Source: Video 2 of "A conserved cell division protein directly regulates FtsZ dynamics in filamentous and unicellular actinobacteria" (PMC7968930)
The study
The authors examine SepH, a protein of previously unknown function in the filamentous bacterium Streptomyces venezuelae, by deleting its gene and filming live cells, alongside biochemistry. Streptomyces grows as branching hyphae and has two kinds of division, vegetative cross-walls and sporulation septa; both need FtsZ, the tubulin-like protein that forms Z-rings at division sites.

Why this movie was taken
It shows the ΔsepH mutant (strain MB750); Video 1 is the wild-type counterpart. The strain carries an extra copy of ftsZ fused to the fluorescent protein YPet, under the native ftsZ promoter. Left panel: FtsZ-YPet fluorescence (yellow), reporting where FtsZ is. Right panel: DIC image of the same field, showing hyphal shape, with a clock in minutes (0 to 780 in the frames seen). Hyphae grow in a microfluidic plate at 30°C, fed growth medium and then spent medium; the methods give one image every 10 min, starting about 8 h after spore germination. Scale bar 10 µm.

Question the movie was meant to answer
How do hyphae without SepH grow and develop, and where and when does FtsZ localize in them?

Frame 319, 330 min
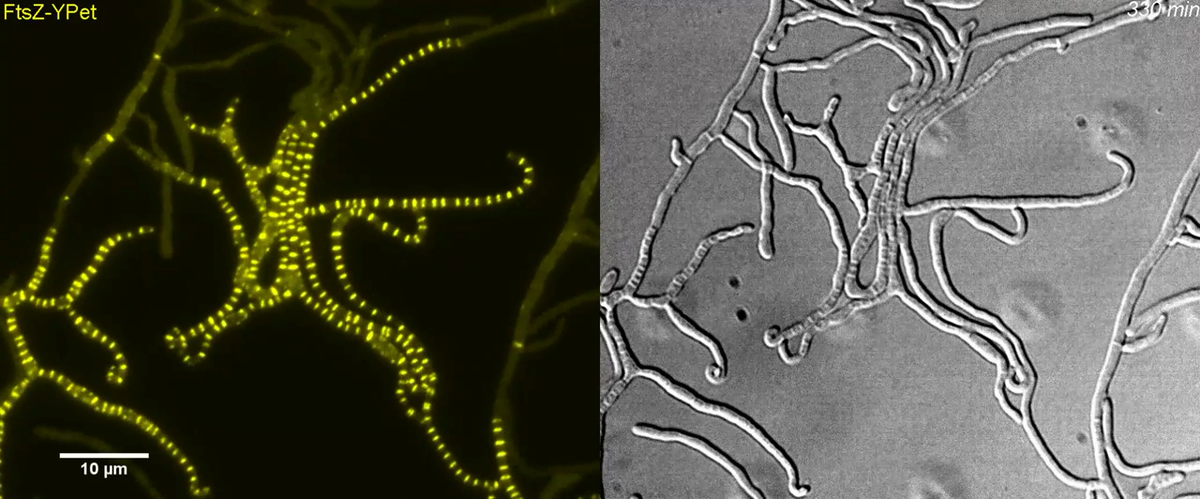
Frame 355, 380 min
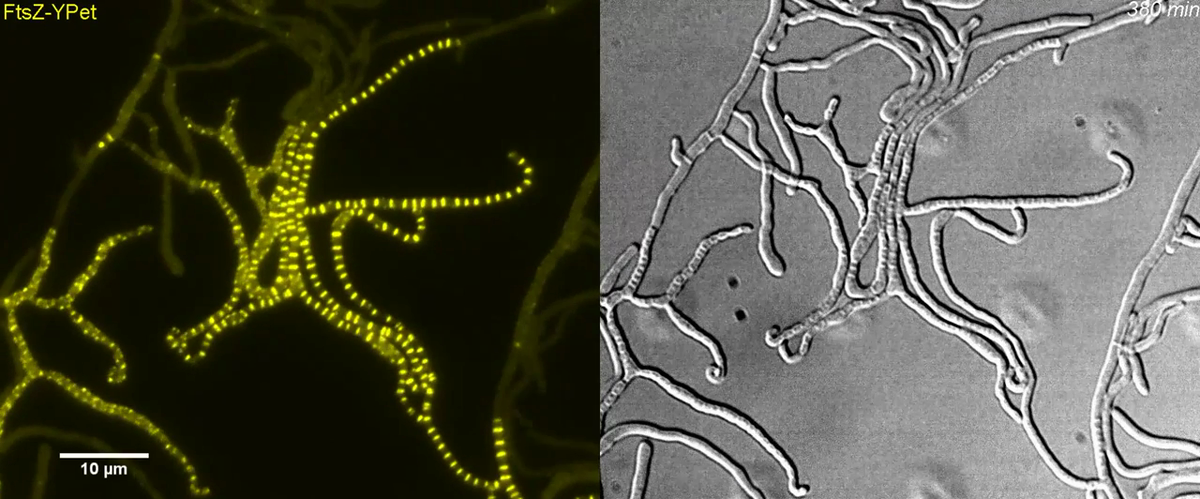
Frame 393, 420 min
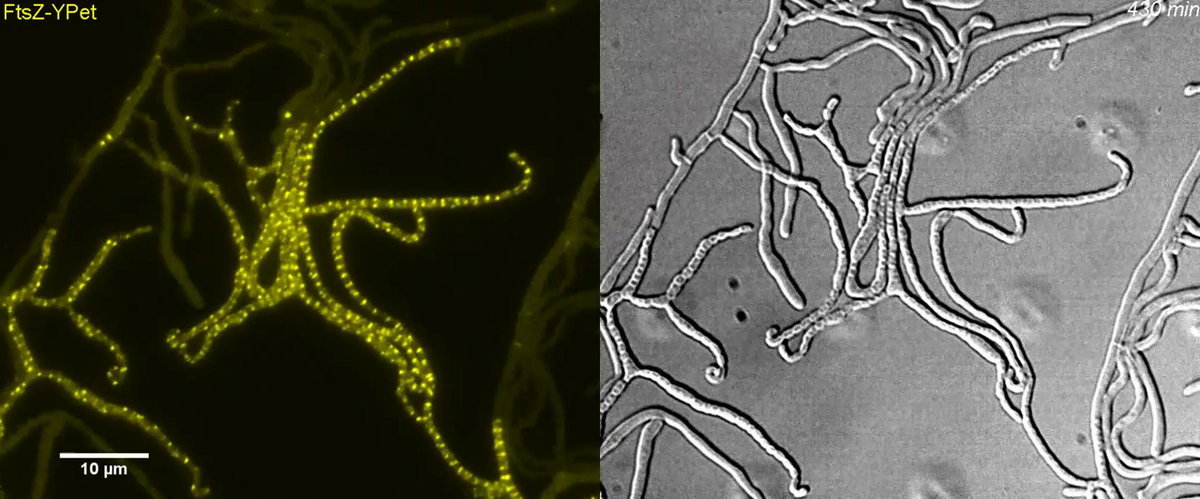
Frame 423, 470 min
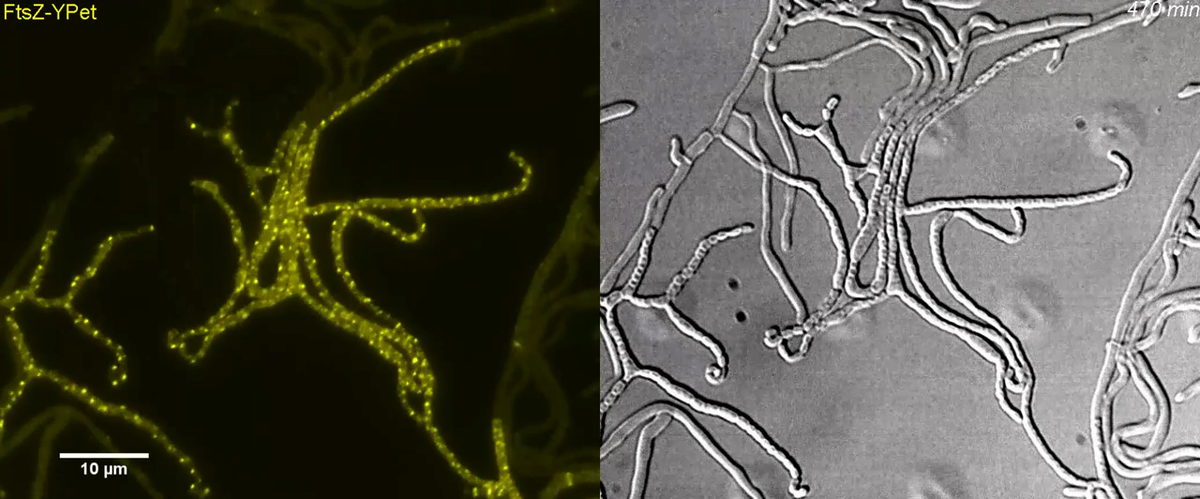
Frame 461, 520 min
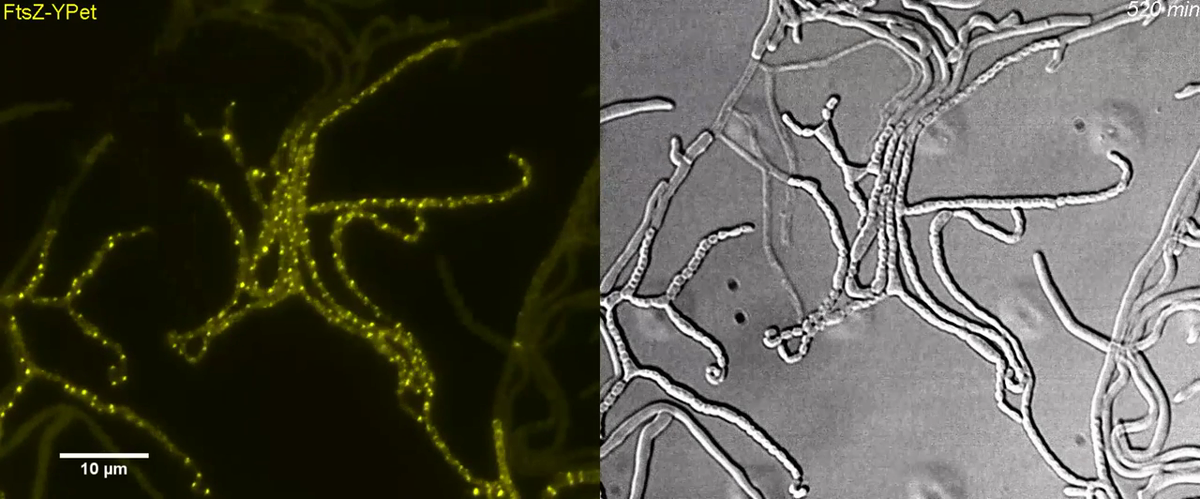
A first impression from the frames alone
The brightest and longest-lasting late FtsZ foci sit where rings failed to form. Seen: at 320-380 min a few stretches stay hazy while neighbouring ladders condense, namely the fork, part of the left strand, a patch in the lower arm and the triangular branch junctions. From about 520 min to the end, most of the foci that stay brightest lie at or very near these stretches, while dots in well-laddered hyphae fade. At least one bright late dot, on the strand right of the fork, lies in a normally laddered stretch, so the match is not perfect. Inference: undivided long compartments hold more unassembled FtsZ, which collects into one stable cluster instead of being used in rings and then lost. Late foci could then mark division failures. The notes call the foci stable remnants but do not link them to the failed stretches.

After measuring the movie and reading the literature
Late bright FtsZ dots favour undivided stretches
In one movie of a mutant bacterium that skips some of its division rings, 7 to 9 of the 20 brightest late clusters of the division protein FtsZ sit in stretches that formed no rings, where about 3 would be expected by chance, although most bright clusters still lie elsewhere.

When Streptomyces sporulates, ladders of FtsZ rings cut a hypha into spores. Without SepH some rings never form, leaving long or triangular compartments. The first reader noticed that, hours later, the FtsZ dots that stay bright lie in those stretches.

What could not be tested comes first. No membrane stain, no photobleaching and no second long ΔsepH movie exist here, so the cause is open. The one other ΔsepH hypha does not repeat the pattern (5 of 42 bright dots in gaps, 6.0 expected), though it may end too early. The wild-type straightened hypha has no long gaps, so it offers no control, and wild-type hyphae also keep bright dots after normal division.

In this field there is an over-representation, but it is late and partial. I mapped ring-poor stretches from the ladder period and asked where the 20 brightest later dots fall. Until about 600 min they fall at chance. Between about 710 and 780 min, 7-9 of 20 lie in ring-poor stretches, where randomly re-placed zones give about 3. So most bright dots still lie elsewhere, and only 5-8 of 65 mapped zones hold one. The result vanishes if weak haze dots count as rings, and brightness shows no rank correlation with ring distance over all dots. Along traced hyphae, brightness rises weakly with compartment length (rho about 0.2); 11 of the 14 longest exceed the short-compartment median, three are dark, and several of the brightest are short. In DIC, at least 7 of 11 inspected bright sites lie in compartments without visible constriction, judged by eye and not blinded.

Dots in failed stretches keep their contrast while those in ladders halve. But failed stretches do not hold more FtsZ: they carry 59% of the signal of ladders at 330 min and reach parity only at the end. What differs is packaging, fewer and two to three times stronger dots. I infer that leftover FtsZ coarsens within a shared cytoplasm; slower loss in lagging stretches is a live rival.

The paper describes the gaps and triangular spores and points to them in this field. Its kymographs stop at 240 min, and the passages I read say nothing about late dots. Nearest relatives are FtsZ granules in starved E. coli and persistent FtsZ foci in minD mutants. What remains new is the late position of bright dots in one field: a lead, not a result.

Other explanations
1) Slower loss in stretches that lag in development. For: zone mean peaks later (frame 365 against 345), and from frame 425 to 657 signal falls to 35% in zones against 28% in ladders. Against: late signal per area is equal, so most of the difference is in packaging. Likelihood 0.25; may act together with coarsening.
2) Chance or selection from a few dominant foci in one field. For: 5-8 zones, threshold-dependent, not repeated. Against: zone re-placement null. Likelihood 0.2.
3) Haze is stacked hyphae. For: the fork and lower arm are crowded. Against: two triangular junctions, (216,182) and the bottom-left gap at (69,390) are on single hyphae, and zones are dimmer, not brighter, during the ladder. Likelihood 0.1.
4) Insoluble inclusion bodies. For: late, long-lived, spent medium. Against: a dot disappears and one reappears at BL13, though focus drift could do that. Cannot be settled without photobleaching recovery.
5) Bleaching, display or compression. Unlikely: both classes share frames and scaling (inference).

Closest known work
Nearest opened: PMC7968930 (source; passages): same field, gaps and triangular compartments. What is left as new is only where the brightest foci lie several hours later.
PMC6341109 (opened, passages): E. coli FtsZ becomes insoluble cell-pole granules in late stationary phase; similar late clustering, no link to failed division in the passages read.
PMC7078482 (opened, passages): in B. subtilis minD mutants FtsZ rings and foci persist indefinitely and total FtsZ scales with cell length; differs because these are unrecycled rings.
PMC8748795 (opened, passages): SepX in S. venezuelae, same reporter, failed septa; rings disassemble after about 2 h in wild type, no late foci by compartment in the passages read.
PMC9823044, PMC5943314, PMC4852450: abstracts only, altered or defective sporulation septation in S. coelicolor.
Schlimpert 2017 (dynamin mutants with failed septa, probably the most relevant comparison) was not returned by my searches and not read.

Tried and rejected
- Maximum-projection ring map on traced hyphae: negative (p 0.75-1.0), but failed its own positive check.
- Ring threshold 25: no enrichment (p 0.13). All-foci rank correlation: none at any threshold. Averaged 507-575 map: none.
- Single frames before about frame 545: chance.
- Zones contain more FtsZ: rejected.
- Replication in the straightened ΔsepH hypha: 5 of 42 against 6.0 expected.
- Brightness set by compartment length: only weak, with exceptions both ways.
- Stacked hyphae as the whole cause: single-hypha cases argue against.
- Wild-type decay in a fixed region: contaminated by neighbouring hyphae, not used quantitatively.

